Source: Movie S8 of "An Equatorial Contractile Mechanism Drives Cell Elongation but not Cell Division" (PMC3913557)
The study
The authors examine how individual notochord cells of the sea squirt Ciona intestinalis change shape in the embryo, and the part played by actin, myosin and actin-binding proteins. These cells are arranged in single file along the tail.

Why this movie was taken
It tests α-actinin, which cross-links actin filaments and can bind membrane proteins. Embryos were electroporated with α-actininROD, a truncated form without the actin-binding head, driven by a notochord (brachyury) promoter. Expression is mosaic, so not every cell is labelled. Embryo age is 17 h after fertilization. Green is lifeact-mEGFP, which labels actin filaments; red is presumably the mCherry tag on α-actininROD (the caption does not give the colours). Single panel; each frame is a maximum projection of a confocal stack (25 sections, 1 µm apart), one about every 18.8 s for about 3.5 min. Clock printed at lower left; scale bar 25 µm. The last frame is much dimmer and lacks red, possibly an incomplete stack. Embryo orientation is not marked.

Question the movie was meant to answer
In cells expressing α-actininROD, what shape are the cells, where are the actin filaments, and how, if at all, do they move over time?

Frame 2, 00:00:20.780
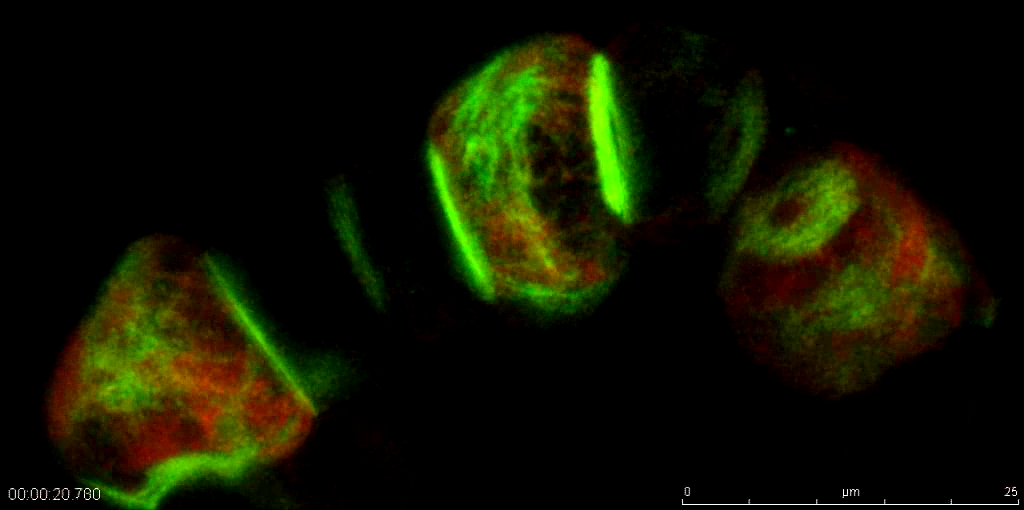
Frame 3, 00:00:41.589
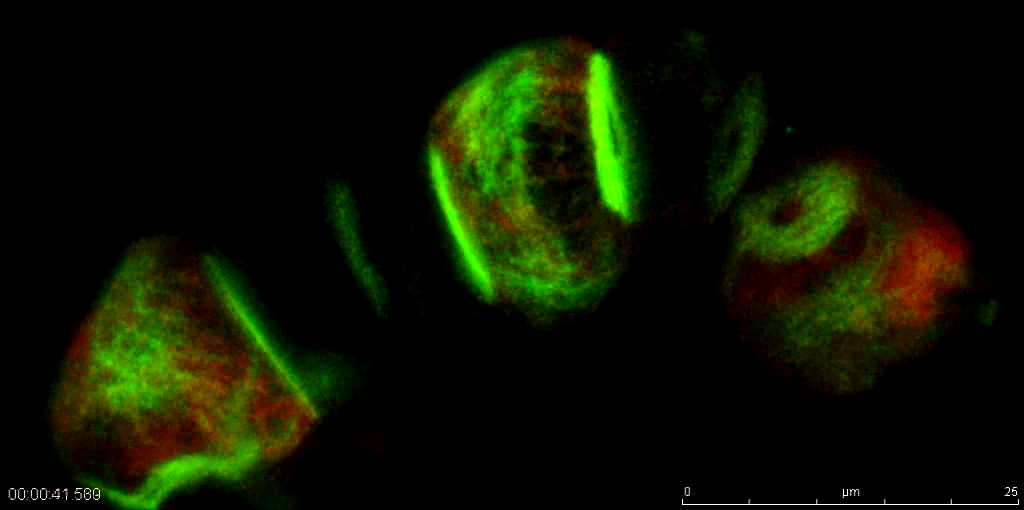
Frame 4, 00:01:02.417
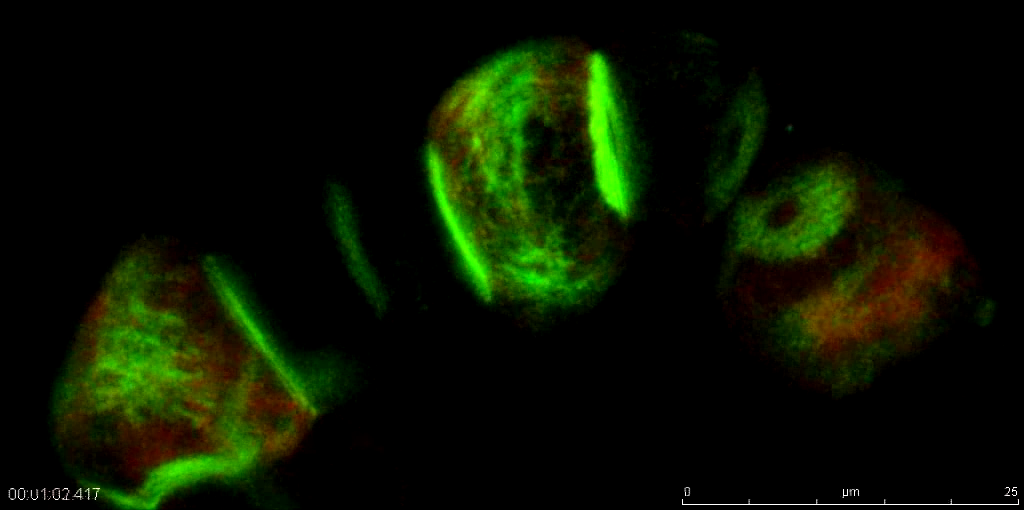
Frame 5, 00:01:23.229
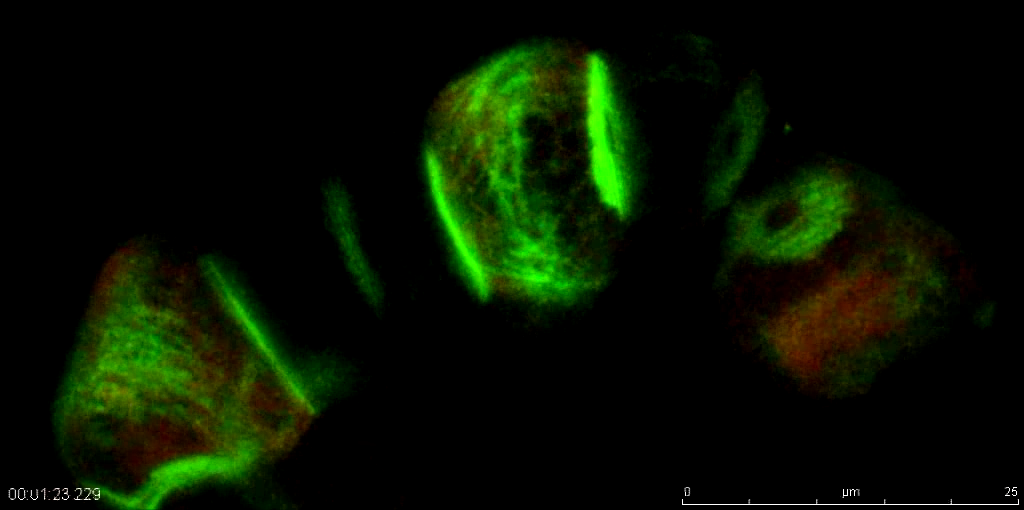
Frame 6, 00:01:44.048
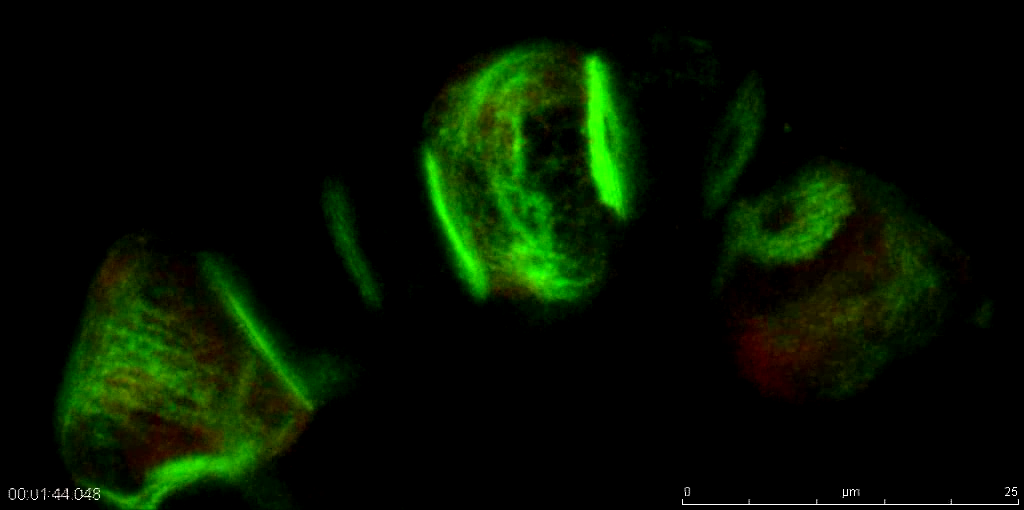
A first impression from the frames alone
A ROD-rich, lifeact-poor zone travels around the lateral cortex while the end-face ring stays put. Seen: the ROD-rich zone leaves the outer shoulder (0:20), forms a lobe (0:41), crosses the near face (1:02-1:23) and reaches the opposite margin (1:44). It moves about 4 µm per interval, near 0.2 µm/s, and lifeact fills in behind it. The ring hardly moves, which argues against whole-cell rotation. Known: ordinary blebs swell and retract in place, whereas circling blebs ('circus movements') occur in some dissociated embryonic cells. Inference: here the end faces may confine a bleb-like weak zone to the free lateral belt, so it can only run around the cell. A travelling wave of cortical composition, with little detachment, is also possible because the edge moves much less than the signal does.

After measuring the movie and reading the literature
A bright patch sweeps across one notochord cell
In one sea-squirt notochord cell making a truncated α-actinin, a patch rich in that protein sweeps in one direction across the visible side in about 1.5 minutes while the cell's end face stays put; whether it is a moving bulge, a chain of separate blebs or a contraction wave cannot be told from this movie.

Before the finding, its limits: one cell, one pass, no membrane label, 20.8 s sampling, and no movie with a soluble red protein but no ROD.

Ciona notochord cells normally bleb on the free lateral surface: the membrane expands in about 27 s, actin gathers, and it retracts. In the right-hand cell of Movie S8, 1 of 3 ROD cells in the field, a ROD-rich zone instead moves one way: from the outer shoulder to the right margin (0:41), across the near face as a band, to the lower-left margin (1:44). The centroid moves 4.6 and 3.8 µm per frame in mid-course, about 0.2 µm/s, and 0.9-2.3 µm per frame elsewhere; the last step, in nearly bleached red, is backwards. The zone brightens against bleaching and is not saturated. The end-face ring moves about 1 µm at most, mostly field drift, so whole-cell rotation is unlikely.

The zone is lifeact-poor only in part. At 5 of 6 sites green falls and then partly recovers, but along the path red and green correlate positively until f5, and one site does not recover. The edge appears to swing out with the zone when red helps define it; with green alone it does not. A bulge is therefore not shown.

I still favour a moving bleb-like bulge, at about 50%. Successive neighbouring blebs (25%) and a contraction or composition wave (20%) stay open. Confinement by the end faces and a role for ROD are untested.

In the other ROD movie (S7, 15 hpf), 0 of 5 measured cells showed convincing directed travel. Their red patches recur near every 64-80 s, strongly in two cells, less surely in three; the five were hand picked and two of the excluded cells looked slow. This suggests recurrent pulsing and does not repeat the travel. The remaining four movies opened cannot test it.

The paper reports more bleb movement in ROD cells and actin bundles moving along the body axis. Fig 6B is a single still of this field. No travelling zone appears in what I read; Fig S9 was not available. The nearest result opened is the cortical contraction wave that travels round mouse blastomeres with an 80 s period. Circling blebs in dissociated embryonic cells are recalled, not retrieved.

Verdict: a real movement, seen once, probably an instance of a known class of travelling cortical disturbance, with its mechanism undecided.

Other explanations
(1) Separate blebs at neighbouring sites, about 25%. For: S7 patches jump and have mixed direction; an ordinary bleb expands in about 27 s, close to one frame. Against: bands in f3, f4 and f5 of S8 overlap in order. Not excluded.
(2) Contraction wave or cortical composition wave displacing cytoplasm, little detachment, about 20%. For: green-only edge is still; S7 recurrence near 64-80 s is like the 80 s waves of mouse blastomeres. Against: no lifeact-bright front was seen to travel with it through all frames.
(3) Movement of an internal pool, or rotation, about 4%. Whole-cell rotation is disfavoured by the still ring; an internal pool is not excluded.
(4) Artefact of bleaching, drift or saturation, about 1%.

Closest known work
Nearest opened: PMC8982894 (passages): periodic cortical waves of contraction that travel round mouse blastomeres, period 80 s at the 8-cell stage. Same: a cortical disturbance moving round a cell on a minute scale. Different: contraction waves in blastomeres, repeated, with many embryos; here one pass of a ROD-rich zone in a notochord cell. PMC3913557 (source, parts): increased blebbing in ROD cells; no travelling zone in parts read. PMC4612727 (passages): Ciona ring moves along A-P. PMC3989058: bleb review, no match for circus, rotat, travel or propagat. Abstract only: PMC6391022 (cytoplasm flows into blebs), PMC5762918 (travelling cortical protein waves). 'Circus movements' of dissociated embryonic cells are recalled, not retrieved. Left as new: a single instance in a ROD-expressing Ciona notochord cell.

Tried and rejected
Came out against the reading: green-only edge still; red-green correlation positive in f1-f5 and no green recovery at 15 µm; backward last centroid step; S7 directions mixed.
Single-curve kymograph: peak leaps 10.8 µm f3-f4 while the centroid moves about 4.6, so leading-edge speed is uncertain.
S7: eight cells outlined at first with a faulty global drift estimate (discarded); seven re-tracked, where A and B looked slow rather than pulsing (lag 1-3 correlations 0.72, 0.52, 0.52 and 0.65, 0.40, 0.34), though those profiles ran off the cell; five (C, E, F, G, H) kept for a check. Exclusion of A, B and D was by hand. Lag-2 correlation was negative in 5 of 5 (shuffle p below 0.005). Return at lags 3-5: p = 0.042, 0, 0, 0.012, 0.01, uncorrected for five cells, so strong in E and F, borderline in G and H, weak in C. Period is resolved only to coarse bins (3.4 or 4.2 frames). The test does not separate travelling from standing pulses, and projection may overlay near and far faces.

